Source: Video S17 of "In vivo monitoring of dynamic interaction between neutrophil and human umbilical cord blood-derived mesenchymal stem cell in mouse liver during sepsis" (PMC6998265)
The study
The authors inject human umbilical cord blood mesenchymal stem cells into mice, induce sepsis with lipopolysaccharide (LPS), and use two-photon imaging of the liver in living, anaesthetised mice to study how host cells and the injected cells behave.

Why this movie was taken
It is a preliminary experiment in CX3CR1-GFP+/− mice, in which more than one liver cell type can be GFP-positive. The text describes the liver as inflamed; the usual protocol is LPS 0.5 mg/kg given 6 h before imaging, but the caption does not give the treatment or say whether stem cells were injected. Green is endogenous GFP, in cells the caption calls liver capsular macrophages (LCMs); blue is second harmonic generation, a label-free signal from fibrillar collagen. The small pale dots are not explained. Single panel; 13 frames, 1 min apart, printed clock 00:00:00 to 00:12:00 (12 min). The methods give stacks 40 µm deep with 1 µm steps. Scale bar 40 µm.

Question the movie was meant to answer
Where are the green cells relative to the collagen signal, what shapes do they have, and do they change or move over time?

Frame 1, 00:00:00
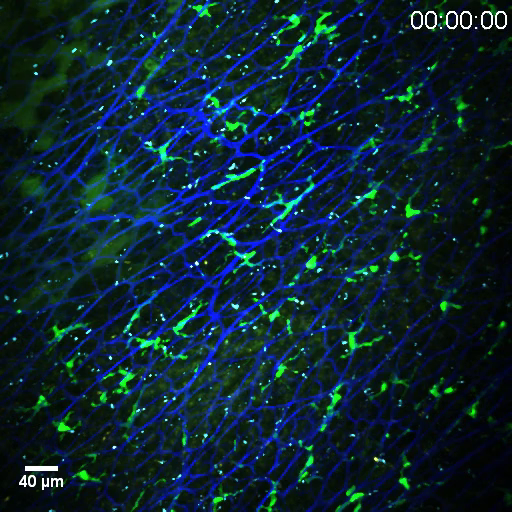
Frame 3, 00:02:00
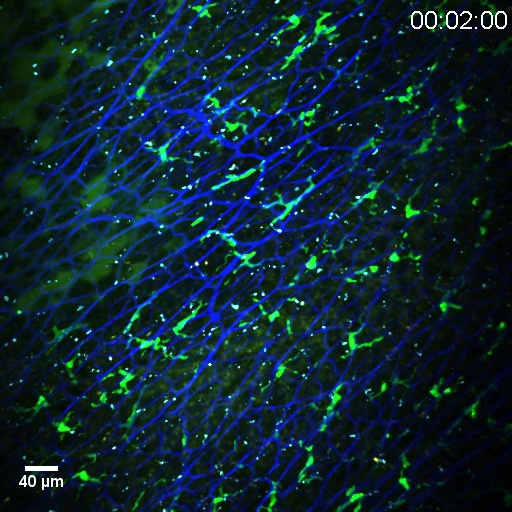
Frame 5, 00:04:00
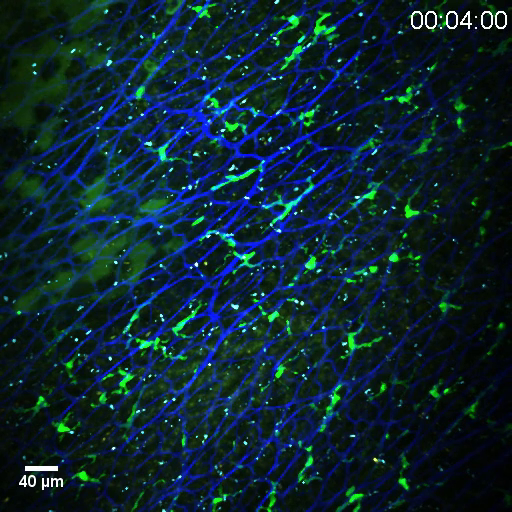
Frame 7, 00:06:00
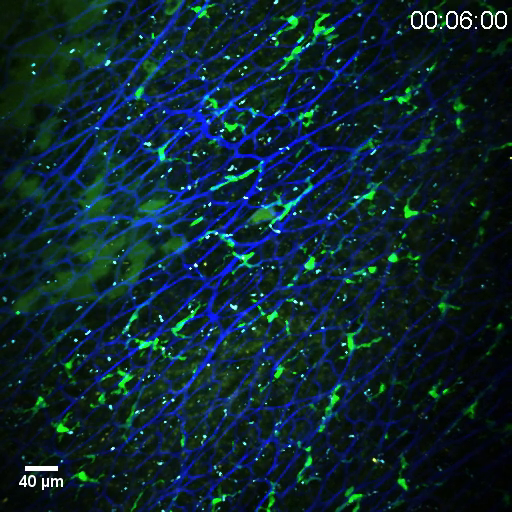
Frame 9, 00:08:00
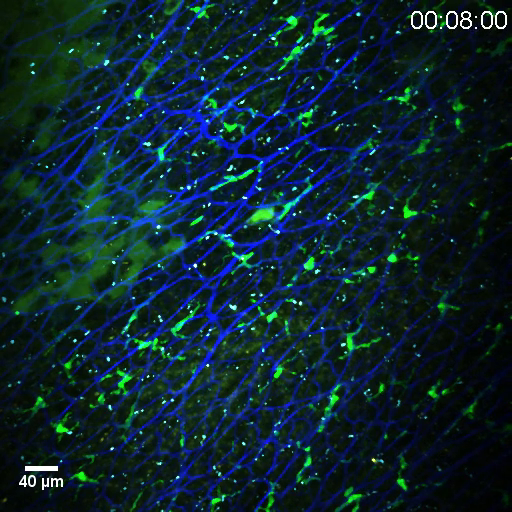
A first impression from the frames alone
Patches switch on one cell-sized unit at a time and then blur and dim, as if a disturbance recruits cells in sequence. Seen: a few patches are present at 0 min. A separate oval unit beside a collagen bundle becomes clear at 3-4 min, larger units below it fill at about 4-5 min, and another nearer the centre appears at 6 min. Gaps the size of a cell stay dark among lit neighbours at 7-8 min. By 10-12 min several early outlines are less distinct and merge into haze. Known: membrane damage, redox change and calcium or ATP signalling can spread between epithelial cells. Inference: each cell may cross a threshold, brighten within a few minutes, then lose its contents or contrast. A roughly outward order would suggest spread between neighbours, while a scattered order would suggest independent failure under shared stress such as drying, pressure or laser exposure.

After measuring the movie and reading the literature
Surface liver cells light up one by one
In this live mouse liver, about 37 cell-sized patches brighten at scattered moments over 12 minutes and mostly stay bright, with a colour unlike the GFP label, and similar patches brighten in one control movie; the cause is untested, but local tissue stress or light damage is the likeliest.

What could not be tested comes first: there is no laser-power series, damage dye, spectrum, cell marker or raw stack, so the cause is inferred.

What is seen is clear. In S17, 37 regions, mostly 25-35 um long, brighten step-wise with half-rise times from 0.7 to 11.2 min; a few of the smallest may be macrophage branches. The clearest cell, near the centre, stays at 41 for five frames and climbs to 208 while the fibres and dots around it hardly change. Collagen sharpness fell equally in lit and unlit areas, so focus change does not explain these units, though it may contribute to haze at the upper left and right.

The claimed dimming fails: 19 of 23 early units end above 90% of their maximum, and 4 dip to 0.77-0.90. Late merging is visible, largely because gaps fill.

Spread between neighbours is not established. Onset clusters by region (p 0.016-0.04), and one test in the main cluster gave p=0.037, but the remaining tests were null, and a simulated wave was easily detected. Weak local spread remains possible.

The added light has a red-to-green ratio of about 0.28, near liver autofluorescence and well above the 0.10 of bright GFP macrophages. These are display values, and the late haze is nearer 0.22-0.26, but uptake of GFP cannot be the main source.

Of five other movies, one repeats it: the control S19, where the rise is larger, slower and partly a broad brightening. S18, S20, S22 and S1 show none by eye; the small detections in S22 and S1 were taken as motion, and S1 is a weak negative. LPS is therefore not required, and long imaging alone did not suffice.

A lead found after the fact: 6 of 8 macrophage pieces within 25 um of lit cells kept 63% or less of their signal, against 3 of 29 elsewhere. The pieces are not all separate cells, one distant macrophage faded almost completely, and softening near another allows a focus effect.

The best account, at about 0.65, is stress or injury of superficial cells during imaging, each with its own threshold. Rising endogenous fluorescence is a known sign of photodamage, and all-or-nothing responses of single hepatocytes are known in living liver. Light, pressure, poor perfusion and drying cannot be separated here. The paper shows the patches in two stills of Figure S3, and my keyword searches of its text found no comment. The practical message is caution when reading cell behaviour in such fields.

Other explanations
1. Neighbour-to-neighbour spread. For: global clustering of onset; nominal p=0.037 in the main cluster. Against: the other tests null, and the central cell lit apart from earlier ones. n=20, 10 and 5 leave weak spread possible. About 0.12.
2. GFP leaking from macrophages into neighbours. For: 6 of 8 nearby macrophage pieces fade. Against: colour (0.28 against 0.10); no dendritic macrophages in the S19 patch. About 0.05; a minor share in the late haze (0.22-0.26) is not excluded.
3. Depth change or tilt. For: slow drift, SHG mean outside lit areas down 11%, sharpness down about 20% everywhere, visible softening near (407,95). Against: single fixed outlines rise while adjacent fibres and dots hold; no lit-specific sharpness loss. About 0.1 for the units, clearly higher for the upper-left and upper-right haze and for the macrophage fading. SHG retained near lit cells is weak evidence, since lit cells also add blue (dBlue/dGreen about 0.1).
4. Display scaling or bleaching. Against: unlit green 31.9 to 30.2; S19 far region 11-13. Under 0.02.
5. LPS-specific injury. Against: present in control S19, not seen in LPS S20, one movie each; S17's own treatment is not stated in its caption. About 0.05.

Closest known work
Nearest: PMC4208781 (opened). Same: rising endogenous two-photon fluorescence on repeated scanning marks photodamage, in mouse brain in vivo and in cryosections including liver; heterogeneous. Differs: picosecond 781 nm laser; liver only as sections. Left as new: cell-by-cell timing in living liver, and possible fading of nearby GFP macrophages.
PMC3950152 (opened): all-or-nothing mitochondrial depolarisation in single hepatocytes in living mouse liver, neighbours often opposite, read as a threshold effect. Differs: ethanol, dye readout, hours, and blue NAD(P)H falls.
PMC10939229 (opened): photodamage-monitoring microscope; only introductory passages returned. PMC8353720 and PMC10945343: listings only, not opened.

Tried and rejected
Spread: Moran's I and nearest-earlier-unit tests with shuffles and a simulated wave; no consistent spread, one nominal p=0.037. Defocus: SHG intensity and sharpness, no lit-specific loss. GFP uptake: rejected by colour (a check crashed). Repeat: 5 movies opened, 1 positive. Macrophage fading: 25 um cut-off chosen after seeing the data, one movie, pieces not independent, three distant exceptions, and ring background rising beside lit cells biases the subtracted ratio; raw values for selected cells still fall. It is reported as a lead only. Not run: per-unit blur, onset-order test in S19, raw z-stack check (no stacks).

